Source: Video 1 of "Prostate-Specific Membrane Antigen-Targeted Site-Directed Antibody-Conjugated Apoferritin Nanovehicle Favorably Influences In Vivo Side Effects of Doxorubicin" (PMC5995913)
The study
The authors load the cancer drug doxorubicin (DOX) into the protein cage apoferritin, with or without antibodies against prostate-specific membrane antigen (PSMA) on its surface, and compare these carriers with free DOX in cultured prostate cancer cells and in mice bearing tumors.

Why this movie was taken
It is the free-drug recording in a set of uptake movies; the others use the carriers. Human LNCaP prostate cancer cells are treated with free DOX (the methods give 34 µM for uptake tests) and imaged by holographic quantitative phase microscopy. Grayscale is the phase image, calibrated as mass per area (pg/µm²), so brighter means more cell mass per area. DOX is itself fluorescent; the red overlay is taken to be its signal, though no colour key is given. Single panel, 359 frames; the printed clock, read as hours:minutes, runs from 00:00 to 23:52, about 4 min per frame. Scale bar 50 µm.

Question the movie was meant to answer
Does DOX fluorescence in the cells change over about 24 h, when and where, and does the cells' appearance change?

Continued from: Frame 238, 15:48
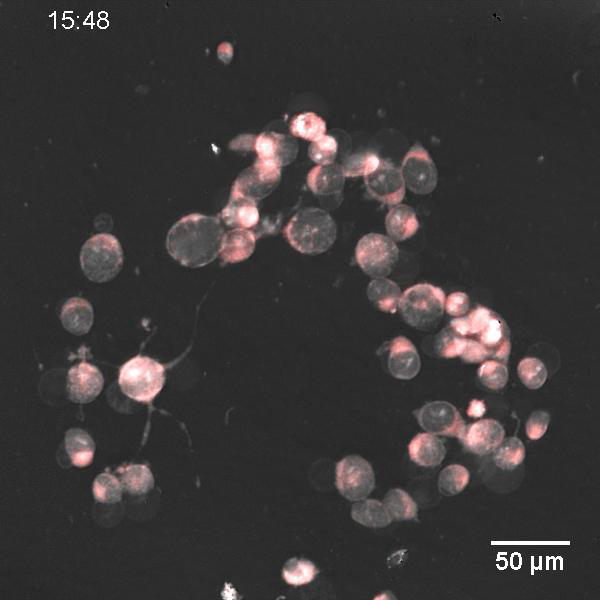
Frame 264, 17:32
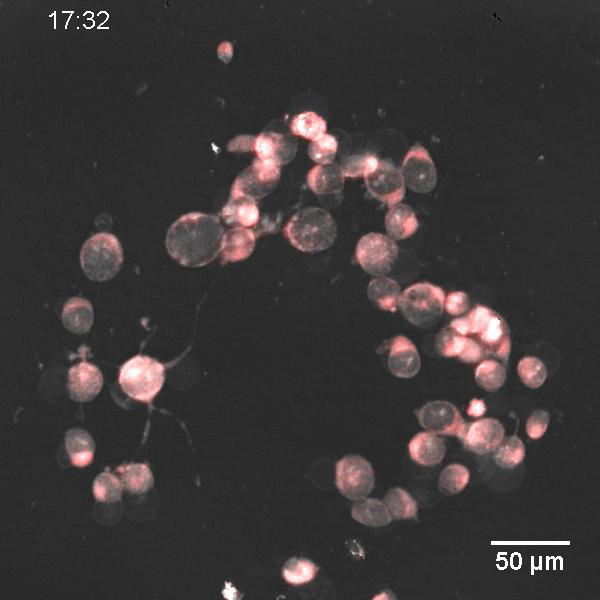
The cells have become nearly static, as expected of dead or dying cells that no longer power contraction, adhesion or repair. Bodies, caps and discs mostly hold their outlines for almost two hours, and none respreads or divides. The branched cell's processes stay anchored, although its body no longer pulls them in. A pale bleb still visible low beside that cell shrinks to a small, granular crescent, so some late leakage or collapse continues, and the lobed clump on the right remains compact.

DOX signal rises markedly and gradually, by about 40% over the field, including the branched cell, its left-hand neighbour and the large oval cells at the lower right. Cell mass and outlines hardly change meanwhile, so packing explains this rise less well than earlier ones. Drug from the medium may still be binding exposed cell components, or bound drug may be becoming less quenched. A brief field-wide dip shortly before 15:48 shows that the displayed signal also varies with imaging, so part of the rise could be recovery from it. The caps remain strongest and most discs stay weak, so the distribution is largely unchanged.

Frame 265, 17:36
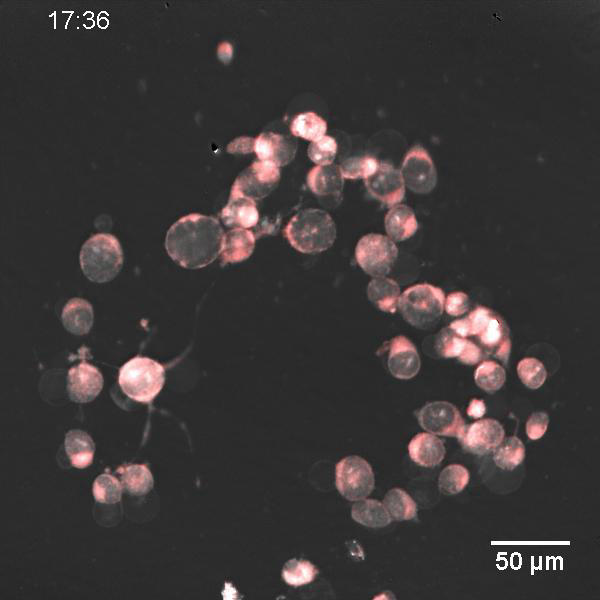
The cells remain static, as expected of dead or dying cells with no visible contraction or repair. Over these four minutes none moves, respreads, divides or ruptures, and the DOX caps stay beside the same pale discs. The branched cell's processes look fainter and thinner, but debris blurs at the same time while many cell bodies keep or gain sharp edges. A shift of focus upward, away from the substrate, is therefore likelier than retraction or breakage.

That shift adds a little about cell form: several discs in the upper cluster and right-hand strand show crisper rims and dense internal spots. These bodies are probably rounded well above the substrate, with the discs lying inside them, which still fits swollen nuclei containing nucleoli. Visible DOX steps up by about 3% over the field, and by 14–17% in a few swollen cells such as the central oval and the isolated oval right-hand cell. A step this sudden, arriving with the focus change, is not evidence of drug uptake.

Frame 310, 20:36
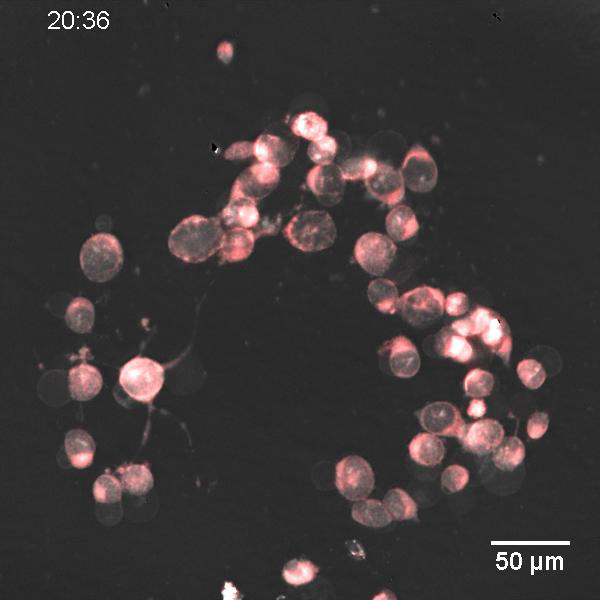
Slow deflation continues in a few cells while most stay static, so injury is still playing out where membranes or residual contents had not yet given way. The large pale cell at the left of the upper cluster gradually shrinks from about 36 µm across to roughly 34 by 30 µm, and its smooth outline becomes uneven, yet its phase mass hardly changes, so it is probably losing water as its swollen membrane slackens. The pale cell in the central gap and the large oval cell in the right-hand strand also grow more angular; the central one loses about 15% of its mass, so it is still leaking contents.

One oval left-hand cell narrows as a faint bleb becomes visible beside it, so its membrane could probably still balloon late. This qualifies my near-static reading at 17:32. A round cell below the lobed clump drifts about 8 µm over the three hours, probably passively through weak attachment, while the clump's lower mass condenses.

DOX forms a stronger, beaded rim on the shrinking cell. Its total there rises by over half, against about a fifth over the field, so packing alone does not account for it and further binding is plausible. Elsewhere the caps and weakly marked discs persist, with no clear redistribution toward nuclei.

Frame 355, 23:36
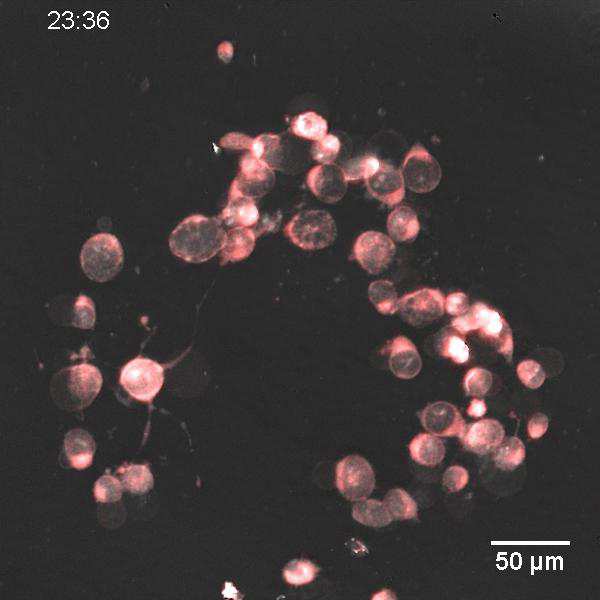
A few injured cells are still giving way, probably because the cortex and membrane separating bodies from blebs fail at different times. One upper-cluster cell pushes out a pale lobe from about 21:04; this grows to roughly 25 µm while the body and its DOX draw to the opposite side, so late ballooning continues.

The left-hand neighbour of the branched cell does the reverse: by about 22:36, its compact body and the nearly empty bleb have given way to one outline about 33 µm across. Its contents and DOX grade into the pale side, so the neck has probably widened and released granular cytoplasm. The oval cell above it condenses into a small DOX-rich body beside its bleb.

Elsewhere, most caps persist beside weakly marked discs, showing no general shift toward nuclei. No cell has recovered, but without untreated cells here, DOX toxicity cannot be separated from recording conditions.

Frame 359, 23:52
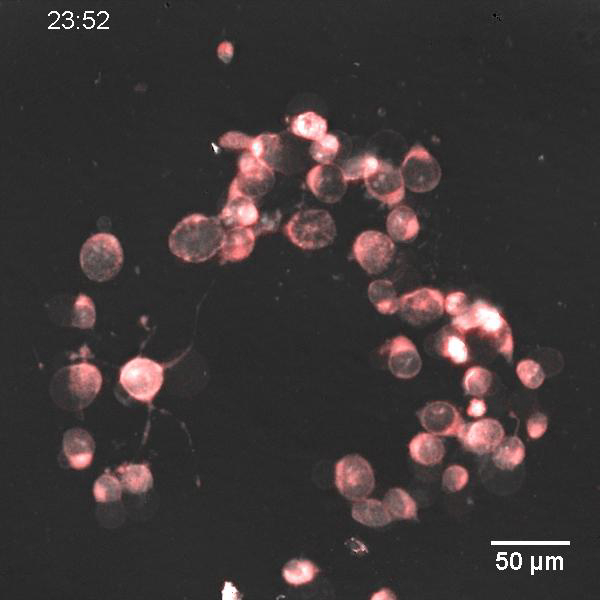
The cells end the recording as static, swollen remains: over these last 16 minutes none contracts, respreads, divides or visibly collapses, and the branched cell's processes stay anchored. The one clear change is in the lobed clump on the right, whose dense upper mass pushes steadily outward at its margin while the clump's total mass stays level. Slow spreading or slumping of dead cell material fits; renewed activity is unlikely. The very faint patch beside the round cell at the top of that strand is the outline of an old, emptied bleb and does not change.

DOX distribution also holds, with caps and rims beside weakly marked discs. Over the whole day, then, detectable drug spread from a few compromised cells to nearly all, while attached cells rounded up, ballooned and lost mass. From other work, large persistent blebs, swelling and continued attachment mark lytic death in phase imaging (PMC6994697). The sequence fits such a necrosis-like death, probably after membrane and ion control failed. The mainly extranuclear signal does not exclude DNA-bound drug, whose fluorescence is quenched, and the drug's causal role still needs an untreated control.

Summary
Free DOX needs no receptor. From other work, it diffuses across the plasma membrane, binds DNA and traps topoisomerase II. At 00:00 these LNCaP cells form a mostly spread, attached network, with DOX signal in only a few compact, possibly compromised cells. By 02:08–03:16 faint signal reaches attached cells, while the cells begin withdrawing processes and rounding up, probably through actomyosin contraction against weakening adhesion. By 06:48 almost every cell is rounded, with no division seen. Pale blebs start at about 04:30 and spread by 06:48; cell bodies widen and pale at nearly constant phase mass, as expected if water enters after ion control fails. Then contents go: one small sphere loses a third of its mass within four minutes at 08:00, one bleb ruptures at 11:00–11:08, and others empty by 14:16 while keeping a thin outline. Field-wide phase mass falls by about a third between 06:48 and 23:52. DOX gathers in caps and rims beside pale discs, probably swollen nuclei. From 15:48 most cells are nearly static, though a few still balloon or deflate until about 23:36. Large lasting blebs, swelling and continued attachment match lytic death in other phase-imaging work (PMC6994697), and high doses of drugs such as DOX are reported to favour oncosis over apoptosis (PMC4372376).

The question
DOX signal does change: it spreads from a few compact cells (00:00) to faint, widespread signal (02:08–03:16), nearly pauses while cells swell (06:48–08:12), then climbs to the end. Its total at 06:48 is about a fifth, and at 15:48 about half, of that at 23:52. It ends mainly in caps and rims, with weak signal over most discs. Cell appearance changes from spread to rounded (06:48), then swollen and pale (15:48, 23:52). The movie answers clearly that signal and form change, and when. It answers only partly how much drug enters and where: very dense cells saturate the phase display and hide DOX, weak signal can fall below detection, focus shifts, DNA quenching matters, and nuclei are unmarked. In two of the companion carrier movies most cells are still spread at about 10–11 h, so rounding by 06:48 is not inevitable under such recording; but those colonies are denser and receive carriers, so they are not untreated controls and DOX is not proven as the cause.

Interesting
1. Rounding runs ahead of most visible uptake. Most cells round between 01:04 and 06:48, by which time only about a fifth of the final DOX signal is present. Little drug may suffice, early drug may be quenched, or handling and light may contribute, though the carrier movies argue against the last. I am confident of the order, not the cause. Untreated and dose-series controls, with extracted DOX measured, would test this.

2. The discs with dense internal spots stay weakly marked while caps brighten (15:48, 23:52), and DOX already lies beside nucleolus-like spots in attached cells at 03:16–04:08. The discs are probably swollen nuclei; drug may be quenched on DNA or held mainly in cytoplasm or lysosomes. I am moderately sure they are nuclei, unsure why they look weak. A far-red nuclear label, an organelle marker and DOX lifetime imaging would separate these.

3. The branched cell stays dense, with no large bleb, until about 09:12, hours after others swell, and its bleb later empties without the body collapsing. It may hold ion balance longer, and its neck may separate the compartments. Its density hides DOX until it pales, so low uptake cannot be judged. This is one cell, so confidence is low. ATP and calcium reporters with a membrane-impermeant dye would help.

